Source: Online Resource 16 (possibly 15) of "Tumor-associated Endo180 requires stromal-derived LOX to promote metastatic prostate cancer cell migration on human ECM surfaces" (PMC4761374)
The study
The authors grow human prostate cancer cell lines on decellularised extracellular matrix laid down by human trabecular bone osteoblasts or HCA2 dermal fibroblasts, film them live, and test what Endo180 and LOX-dependent collagen crosslinking do in their migration.

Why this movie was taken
It belongs to the knockdown experiment, in which PC3 cells carrying Endo180 shRNA (PC3-shEndo180) are compared with scrambled-shRNA controls (PC3-shSCN) filmed separately. Single greyscale transmitted-light panel; no fluorescent marker is displayed, although the shRNA vector also encodes coral GFP. One frame every 30 min for 24 h (48 frames). No clock or scale bar is printed.

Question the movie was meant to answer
What shape do PC3 cells with silenced Endo180 have on human stromal cell-derived matrix, and how, if at all, do they move over 24 h?

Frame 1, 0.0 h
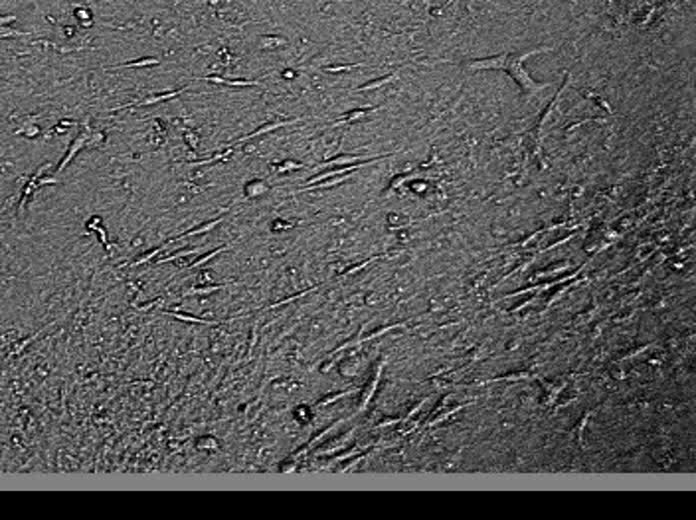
Prostate cancer cells depleted of Endo180 are spread on a scaffold that stromal cells built and left behind, very probably osteoblast matrix, because the fibroblast-matrix film of these cells is separately labelled and shows a different field. From other work, Endo180 is a recycling receptor that binds collagen and carries it inward for lysosomal breakdown; in other cells it also promotes Rho-ROCK contractility and retraction of the cell's tail (PMC9033714). LOX crosslinks collagen and stiffens the fibres that cells pull on through integrins. The experiment asks what shape and movement remain when the tumour cell loses this receptor but the matrix is intact.

Most cells are already attached and polarised as thin, mainly bipolar spindles, many lying nearly parallel, singly or in loose side-by-side groups. PC3 cells on plastic, filmed in the same study, are broader, more varied and randomly oriented, so this shape suggests contact guidance. Individual fibres cannot be resolved, but the grain of the background runs within about 5° of the cells' common axis, as expected if adhesions form along aligned fibres. A few cells depart from the pattern: one is broad with several arms, and some compact, refractile bodies may be rounded, weakly attached or dying cells. Without a displayed marker, I cannot exclude leftover stromal cells among the spindles. Elongation alone does not show migration; that needs later frames, and any Endo180 effect needs the separate control.

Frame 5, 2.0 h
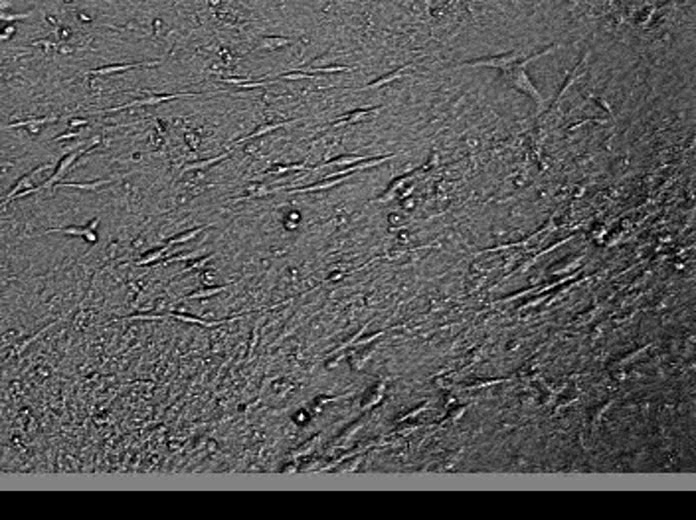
The Endo180-depleted cells are active, but most of the activity is reshaping along their existing axis with only short net movement. Some neighbouring spindles shift or extend in opposite directions while staying parallel, so the matrix probably sets the track without imposing a direction. Two in-line spindles converge, and by 2 h a compact body sits there with long, thin processes at both ends. A steep spindle stays long until 1.5 h, then shortens sharply within 30 min. Tip adhesions giving way under actomyosin tension would look like this, and so would the start of mitotic rounding. Either way, these cells can still release adhesions and contract, although residual Endo180 or a quantitative defect cannot be excluded.

One refractile body extends a process, and a rounded cell loses its round outline among the spindles, so not all compact cells were dying. Another cell rounds up by 1 h and is a close pair of bodies by 1.5–2 h, which makes division the leading reading for it, though detachment and death remain possible. The broad, multi-armed cell barely moves.

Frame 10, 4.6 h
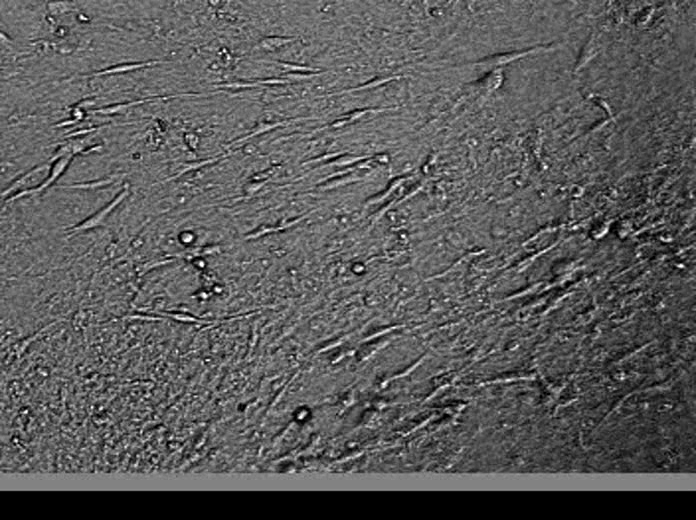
Shape turnover now dominates: several Endo180-depleted cells round up while others respread, and few migrate far. The steep spindle that had shortened is a sphere by 2.6 h and two separate bright bodies by 3.6–4.1 h, so its shortening was probably entry into mitosis. The compact cell with two long processes loses them and is round by 3.6 h, still round at 4.6 h. Near the left-hand spindles, other cells become refractile by 4.1–4.6 h. This fits mitotic rounding, with adhesions dismantled and cortical tension rising, but detachment or blebbing death could look similar.

A paired round body supports division too: its parts separate, one elongates by 3.6 h, and by 4.6 h both lie in line as thin spindles on the prevailing axis. The knobbed cell that had extended a process also spreads into a larger, obliquely aligned spindle. Adhesion and polarity can therefore be rebuilt within hours despite silencing, probably guided by matrix.

The supposedly static multi-armed cell loses its downward arm by 2.6 h, leaving a spindle and a smaller body, so it may have been two overlapping cells. One lower refractile cell stays round throughout, perhaps nonviable.

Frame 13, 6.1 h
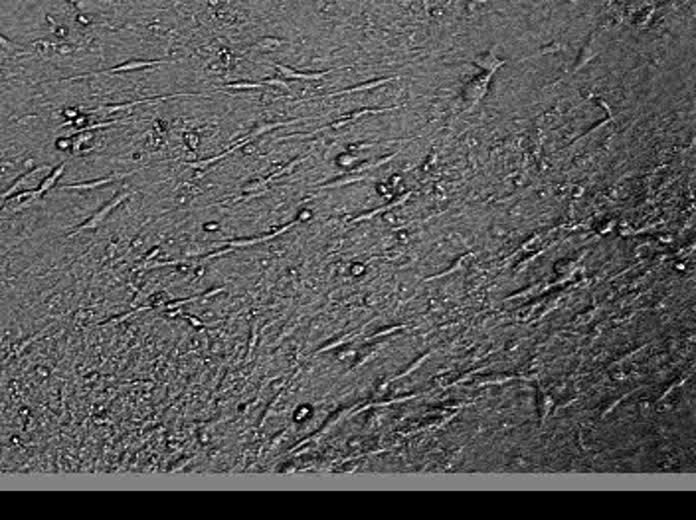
Several Endo180-depleted cells now go through rounding, separation and respreading, which makes division a better explanation than simple detachment for at least some. Left of centre, the cell that was large and round at 4.6 h is replaced by 5.1 h by two smaller bodies aligned with the neighbouring spindles. Below it, a long bipolar spindle retracts into a sphere within 30 min; by 5.6 h a two-lobed body lies nearby. This fits mitotic rounding then cleavage, although 30-min gaps leave identities uncertain. In the adjacent refractile cluster, one cell respreads into a thin spindle, so adhesion is rebuilt quickly, probably along matrix fibres.

Rounding does not always mean mitosis. Where the earlier paired body had just formed two in-line spindles, one cell is compact again by 5.1 h and a sphere by 5.6 h, beside a partner that stays thin. If it is the same cell, this comes far too soon for a second division and points to contraction or loose adhesion. Near the central spindles, a body round at 5.6 h is multi-lobed by 6.1 h, which could be division or blebbing death.

The multi-armed cell pulls in its long arm after 5.6 h, an abrupt retraction probably driven by contractility. Its spindle and smaller body now look continuous, weakening my two-cell reading. Sustained long-distance migration is still not evident.

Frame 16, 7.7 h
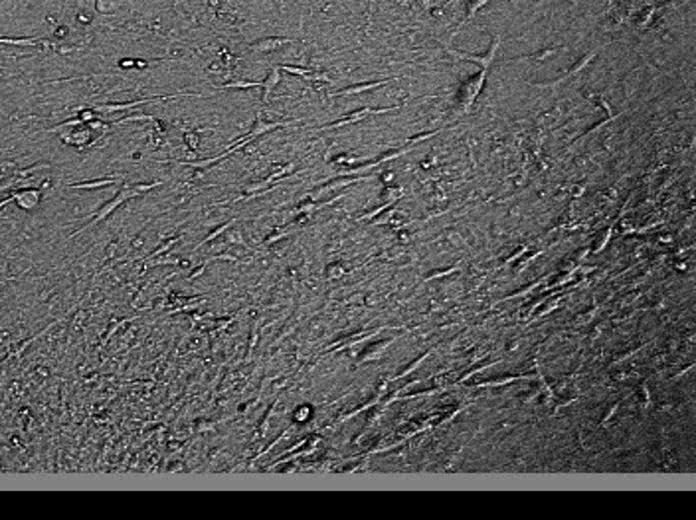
One Endo180-depleted cell now gives the clearest evidence of division so far. The isolated spindle near the upper left thickens and shortens by 6.6 h, becomes a bright sphere by 7.1 h, and is a pair of joined, similar-sized bodies by 7.7 h. This fits mitotic rounding followed by cleavage, although chromosomes cannot be seen. The pair lies along the former spindle's axis, and a thin process persists beside it. In other cells, retraction fibres and remaining integrin contacts can orient the mitotic spindle (PMC4910015), but a cell-intrinsic memory of the long axis can too (PMC7521479), so matrix alignment may reach the daughters by either route.

A contrasting cell, the one that drew in two long processes near 3 h, stays a sphere until 6.6 h and then turns lobed and faint without a clear pair. Over three hours of rounding is long for an ordinary mitosis; delayed mitosis or weak attachment are both possible.

Two spindles in the lower centre, end to end at 6.1 h, slide into side-by-side overlap by 7.1 h: short, guided movement. The long central spindle breaks into shorter in-line pieces, probably several cells that had been touching. The broad, multi-armed cell re-extends processes, so its retraction was reversible. Near the left edge, a pale, swollen body appears among spindles by 7.1 h; rounding or dying are both possible. The lower refractile cell becomes oval without spreading.

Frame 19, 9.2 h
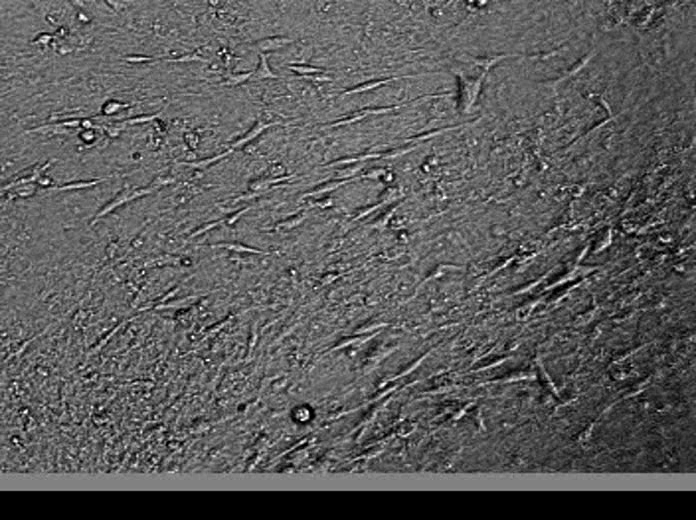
The division left open at 7.7 h now resolves. The paired bodies near the upper left flatten, one still compact at 8.2 h, and by 8.7 h two thin, in-line spindles occupy their place. Both probable daughters have therefore regained adhesion and polarity within about an hour and inherited the mother's axis, as expected if matrix tracks or retained fibres guide respreading. Endo180 depletion does not prevent this. The central cell that had been a sphere for about three hours also flattens and starts to elongate by 9.2 h, so its long rounding was not death.

Just below the daughters, a long spindle collapses within 30 min into a refractile body with a trailing process, still round at 9.2 h: a mitotic candidate, though not yet cleaved. The swollen body at the left edge gives way to elongated forms, making death less likely there.

Guidance is not absolute. A faintly spread cell left of centre narrows into a spindle oblique to its neighbours, and the isolated spindle right of centre extends bent processes at 9.2 h while barely moving. The multi-armed cell redirects an arm without travelling. Proliferation and reshaping still outpace obvious net migration.

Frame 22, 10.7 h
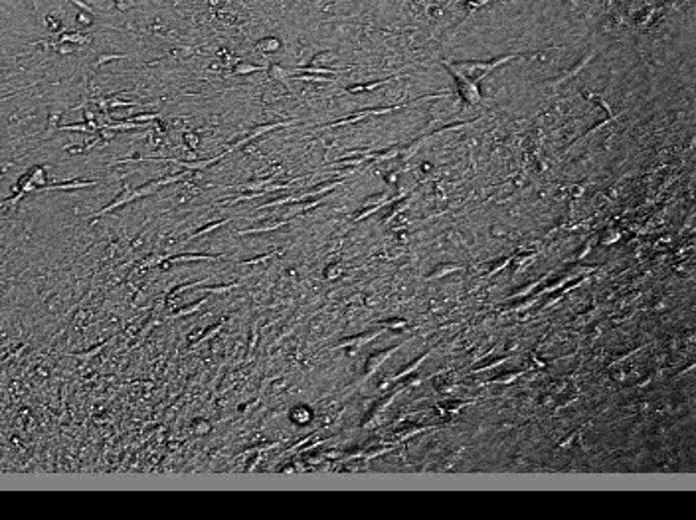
The division cycle continues, and the mitotic candidate left open at 9.2 h now appears to complete it. The round cell in the left cluster becomes two-lobed by 9.7 h, flattens by 10.2 h, and leaves thin, nearly parallel spindles, so respreading again takes about an hour. In the right-hand group a sphere at 9.7 h is two bodies at 10.2 h and spindles by 10.7 h, the same sequence on the same timescale. In the upper centre, a long spindle shortens, becomes a sphere by 10.2 h, then an elongated, knotted body on the original axis by 10.7 h, probably an early cleavage. A lower-centre cell rounds and turns multi-lobed within 30 min; blebbing death remains possible there.

One probable daughter of the upper-left division compacts by 9.7 h, shifts leftward and respreads faintly, so Endo180-depleted cells can make short moves. At lower right, the cell lying across the common axis collapses rapidly and stays compact, consistent with adhesion release under contractile tension or with early mitotic rounding.

The lower refractile cell is now about a third wider than in the first hours and granular inside, without cleaving or spreading: swelling that suits a failing cell. The multi-armed cell gathers its body at the junction of its arms without travelling. Reshaping still exceeds net migration.

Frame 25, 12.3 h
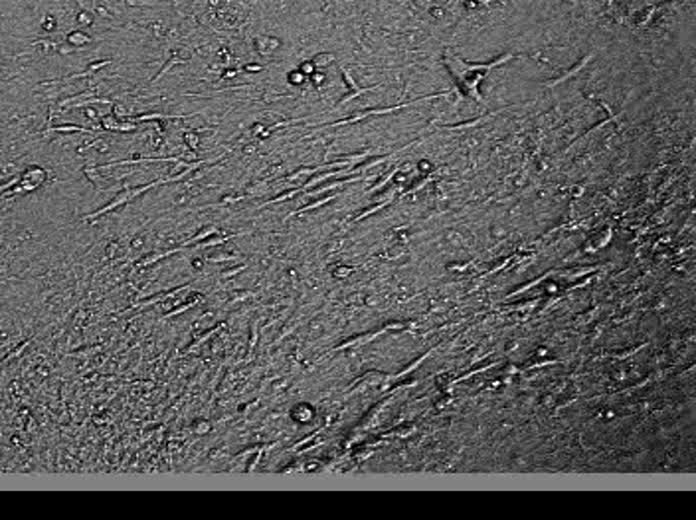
Rounding and probable division intensify among the Endo180-depleted cells. In the upper centre, a small spread cell becomes a sphere by 11.2 h, two in-line bodies by 11.7 h and short, elongating cells by 12.3 h, fitting mitosis followed by respreading. Beside it, parallel spindles draw together and by 12.3 h are replaced by a tight group of refractile spheres; several cells may be dividing, or detaching together. Just below, the long spindle contracts to a round body by 11.7 h and looks two-lobed by 12.3 h. At lower right, a faint spindle rounds, then becomes a pair.

Lower right of centre, compact bodies resolve into bright pairs by 11.2 h. Mitotic rounding therefore fits at least as well as simple adhesion release there, although the small fragments could also mean blebbing death.

The multi-armed cell thickens at its junction but keeps its arms anchored, and most cells remain local and aligned. Turnover of shape, and probably cell number, still outpaces sustained migration.

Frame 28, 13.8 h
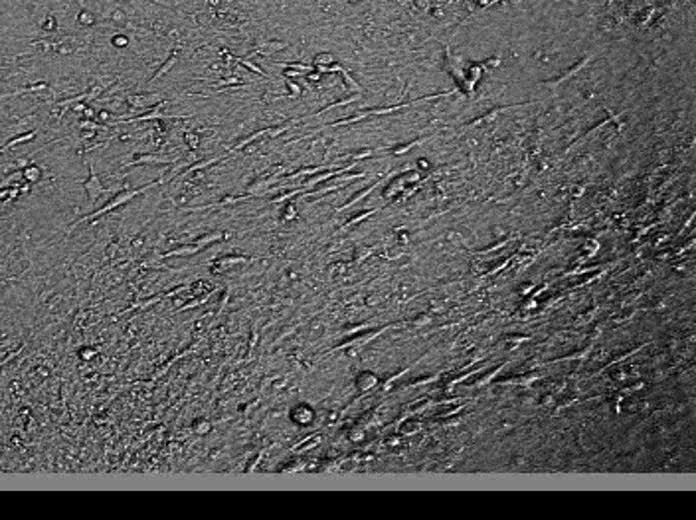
The wave of rounding now gives way to respreading, which favours division over mass detachment, and two Endo180-depleted cells make the clearest runs so far. In the upper left, the faint spindle followed since the earlier division runs along the matrix axis toward the left edge, covering about two body lengths between 12.3 and 13.8 h while staying elongated. Just above it, a pale compact cell elongates at 13.3 h and heads the opposite way, roughly a cell length by 13.8 h, rounding into a sphere as it goes. Guided locomotion therefore survives silencing in at least one spindle, and the track again sets the axis without fixing the direction.

In the upper centre, the tight group of refractile spheres becomes about six or more smaller bodies by 12.8 h, stays clustered at 13.3 h, and by 13.8 h puts out short processes in several directions. These probable daughters regain adhesion before adopting the common axis, perhaps because crowding hides the matrix tracks. Just below, the two-lobed body is replaced by thin, in-line spindles. Lower right of centre, the bright pairs become aligned spindles too, making blebbing death less likely there.

New spheres below the central spindles and at lower left, and a sudden collapse of long spindles into compact bodies at right after 13.3 h, show that rounding continues. A curved process at lower centre becomes a pale, swollen body, possibly a dying cell. The multi-armed cell retracts its long arm and gathers there without travelling.

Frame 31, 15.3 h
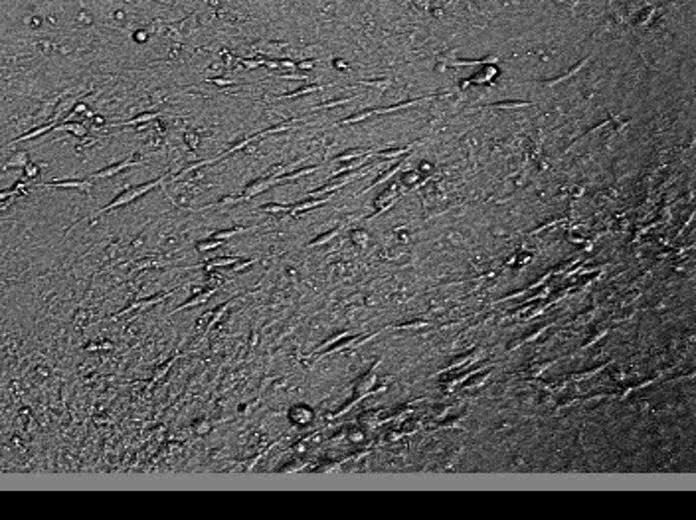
The Endo180-depleted cells now mostly rebuild adhesion and polarity after rounding, and the crowded group in the upper centre shows alignment re-emerging. Its probable daughters exchange their scattered processes for in-line and parallel spindles from 14.3 h, so crowding delayed guidance without abolishing it. The sphere below the central spindles also becomes joined, in-line spindles, while the lower-left one is two-lobed by 14.3 h and flattens by 15.3 h, fitting division. At right, compact bodies respread as parallel spindles by 14.8 h, just as cells beside them round into a refractile row.

The swollen lower-centre body becomes knobbed, then elongates, so my suggestion of death there was probably wrong. At left, a three-armed cell loses arms, becomes bipolar and shifts leftward roughly half a cell length: polarisation with short migration. The sphere that had travelled rightward in the upper left slows and stays round without cleaving, which suits a weakly attached cell better than one in mitosis.

The multi-armed cell rounds up by 14.3 h with a separate thin spindle beside it, reviving the two-cell reading, though division is possible. Most other movement remains local.

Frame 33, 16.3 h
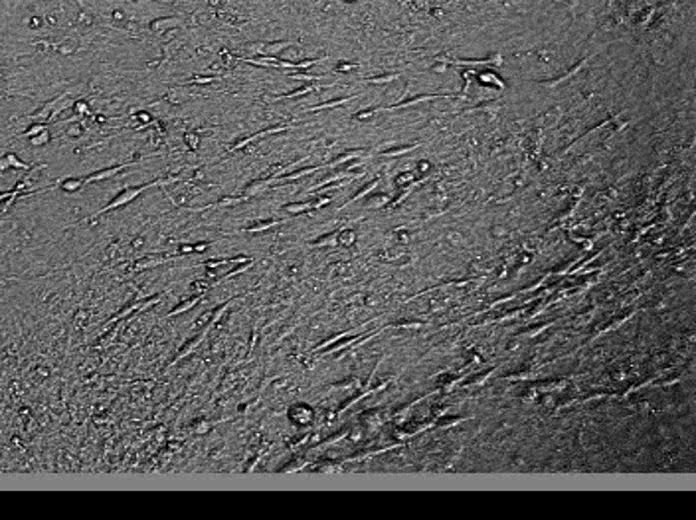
Respreading and renewed rounding now run side by side among the Endo180-depleted cells, so adhesion is cycling continually. Left of centre, one of the short spindles is replaced by a sphere at 15.8 h and by a close refractile pair at 16.3 h. This fits mitotic rounding and cleavage within an hour, although the pair lies slightly leftward and identity is uncertain. At far left, a long spindle collapses to a rounded body after 15.8 h, while its lower neighbour gathers into a bulb at one end.

In the upper centre, the beaded chain of probable daughters smooths into longer, in-line spindles, probably along matrix tracks. Right of centre, a thin spindle emerges by 15.8 h beside a refractile cluster and lengthens on the shared axis: respreading, or a short guided move. The upper-left sphere, round since 13.8 h, is gone by 16.3 h; a pale curved cell lies nearby, so it may have flattened or floated away.

The multi-armed cell re-extends a bent arm without cleaving, so its rounding was probably contractile, weakening the division alternative. No cell in this interval repeats the earlier upper-left runs.

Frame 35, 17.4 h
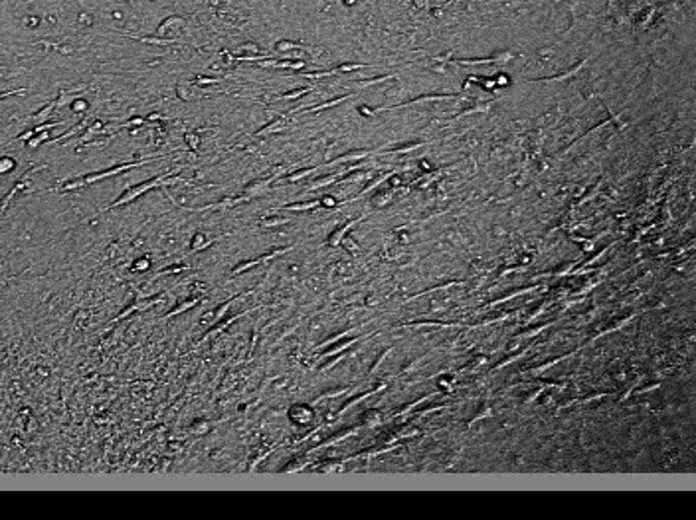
The Endo180-depleted cells keep cycling between rounding and respreading, and guided movement is a little clearer. At far left, a rounded body becomes a tight refractile cluster by 16.9 h and short, near-parallel spindles by 17.4 h, fitting cleavage followed by re-adhesion. The refractile pair left of centre rotates off the common axis, then at least one member begins putting out a process. The spindle just below lengthens by 16.9 h and shortens by 17.4 h, ending roughly half to one cell length rightward; front extension followed by rear release would explain this.

The lower-left bulb smooths back into a long spindle, so that gathering was probably reversible contraction. A round, pale central body is replaced by a bent, short-armed cell, probably respreading before it aligns.

The multi-armed cell retracts into two or three bright lobes, reopening division, although blebbing or contraction could look alike. The large lower sphere remains inert.

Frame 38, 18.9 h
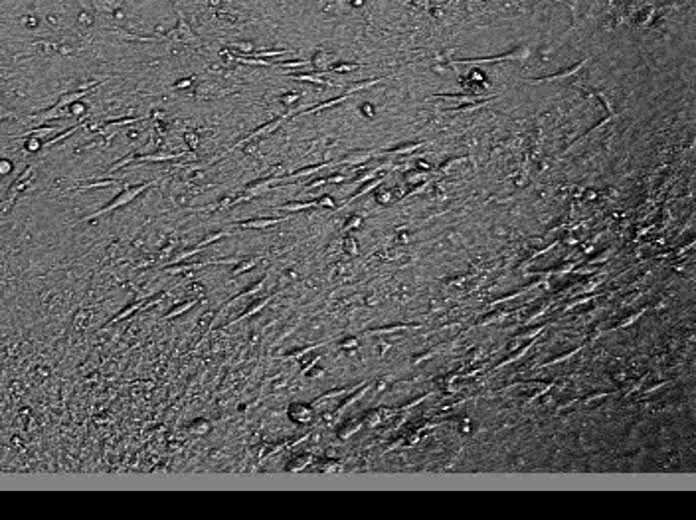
The Endo180-depleted cells keep turning over adhesion and probably dividing, still mainly on the shared axis. In the lower centre, a pair of parallel spindles gives way by 17.9 h to a rounded body that retains thin processes, then to an in-line chain; by 18.9 h a spindle and a compact body have drawn apart. This fits cleavage followed by respreading, with retained fibres perhaps guiding the daughters. A central spindle and a lower-right cell also round and end as paired bodies. The refractile pair left of centre has respread into long, near-parallel spindles, so adhesion recovers there too.

At far left, a body is round again by 17.9 h, making my cleavage reading there less secure. The bent central cell resolves into a spindle and a rounder body, and both end compact, so it may have been two cells and has not aligned.

The multi-armed cell's lobes condense into one ragged, knobbly mass without separating, favouring strong contraction or blebbing death over division. Net displacement remains short.

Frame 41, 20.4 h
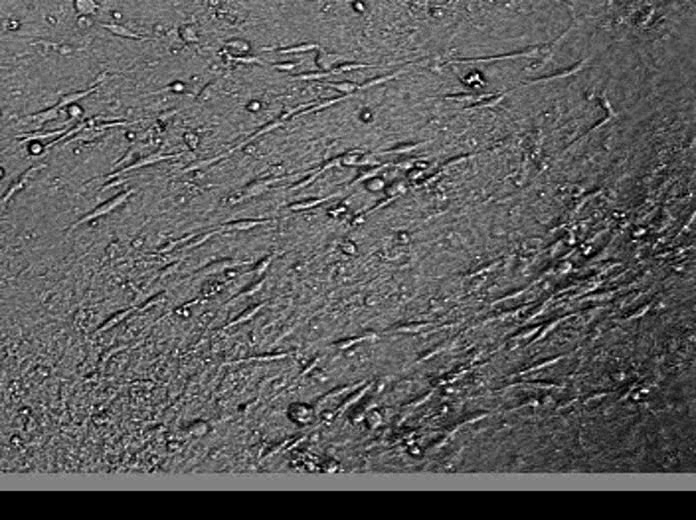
The Endo180-depleted cells keep rebuilding polarity after rounding, and one now makes a clearer short guided move. In the lower centre, a spindle gradually extends leftward until 19.9 h, then elongates strongly as its opposite end draws in by 20.4 h, fitting front protrusion followed by rear release. Beside it, the compact body from the earlier probable cleavage respreads by 19.9 h into a spindle in line with its neighbour.

A spindle left of there becomes a sphere by 19.4 h, stays round at 19.9 h and is replaced by a beaded, in-line chain at 20.4 h. This could be cleavage with early respreading, but the small granules also fit apoptotic fragmentation. In the upper centre, a cell rounds and shifts steadily leftward while aligned neighbours stay put, suggesting weak attachment or amoeboid movement.

Near the bent central cell, the upper compact body now joins a thin, aligned spindle, so it may be respreading after all. The ragged, formerly multi-armed cell neither separates nor respreads, strengthening the case for death over division.

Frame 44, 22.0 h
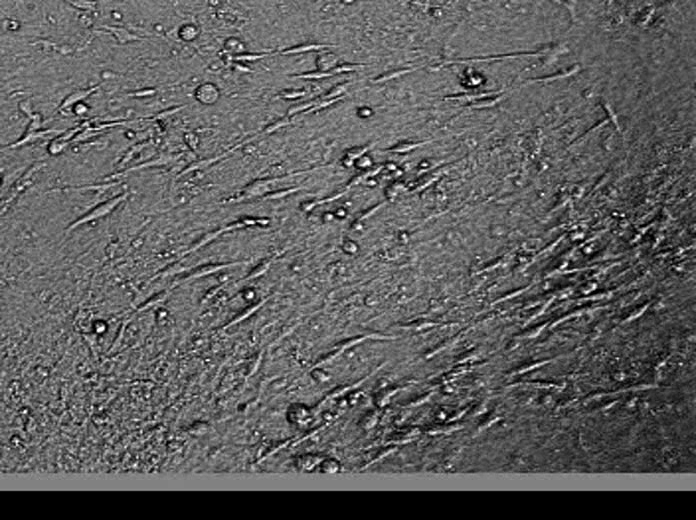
The Endo180-depleted cells now round up together in the centre of the field. Their close-packed parallel spindles there swell and shorten by 20.9 h, and at 21.4–22.0 h about ten refractile bodies, some paired, fill the group. Clustered mitoses would explain the paired, smaller bodies; collective loss of adhesion in a crowded group could look the same until the cells respread or die.

Similar events occur singly. Left of centre, a spindle gathers into a bright body at one end by 21.4 h and becomes two in-line lobes by 22.0 h, its long tail still in place, which fits early cleavage with retained fibres preserving the axis. At lower left, another spindle shortens to an oval and then a sphere by 21.4 h, so it is a mitotic candidate, not yet cleaved.

In the upper field, two round cells respread as short spindles by 20.9–21.4 h. One continues leftward, while the other reverses and retraces about a cell length of its earlier leftward path, so the track does not fix direction. The very long spindle below them resolves into shorter in-line pieces, probably several touching cells.

The granular chain at left yields only fragments and a knobbly remnant, favouring apoptosis over cleavage. A faint upper cell becomes a large, pale, granular sphere, possibly swelling and dying. The lower-centre guided mover fades, and a steeper spindle now lies nearby, so its run was probably brief. The ragged cell still does not respread.

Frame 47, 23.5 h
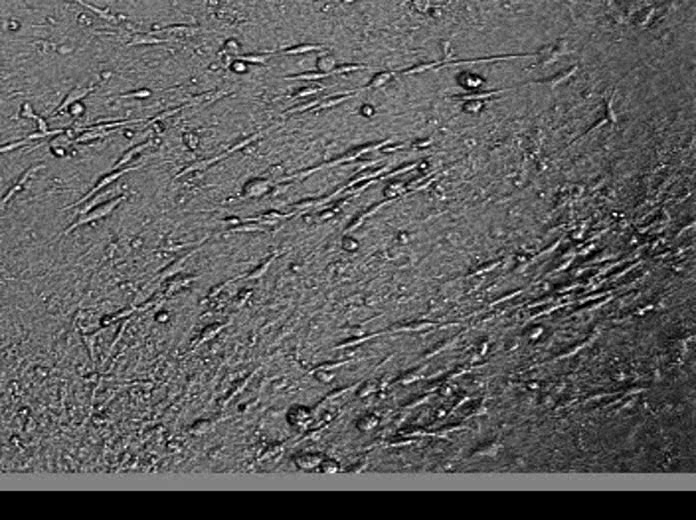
The Endo180-depleted cells end the movie still remaking adhesions along the shared axis. The central refractile cluster loosens by 22.5 h and becomes long, parallel spindles by 23.5 h. The lobed cell left of centre flattens from 22.5 h and is replaced by in-line spindles, consistent with cleavage and respreading. The lower-left sphere becomes lobed at 22.5 h, then a beaded, in-line form, supporting division there.

Other cells lose shape: a broad, pale cell nearby swells into an oval, a spindle below contracts, and a round neighbour turns granular and ragged, possibly blebbing. In the upper field, two pale spheres lose their outline by 22.5 h. One is followed by thin spindles, so my swelling-and-dying reading is weaker if that is the same cell; the other leaves debris. The ragged cell still does not respread.

Over the day, Endo180-depleted cells remained mainly spindle-shaped and matrix-aligned, with frequent probable divisions and mostly short movements; attributing this to silencing requires the control.

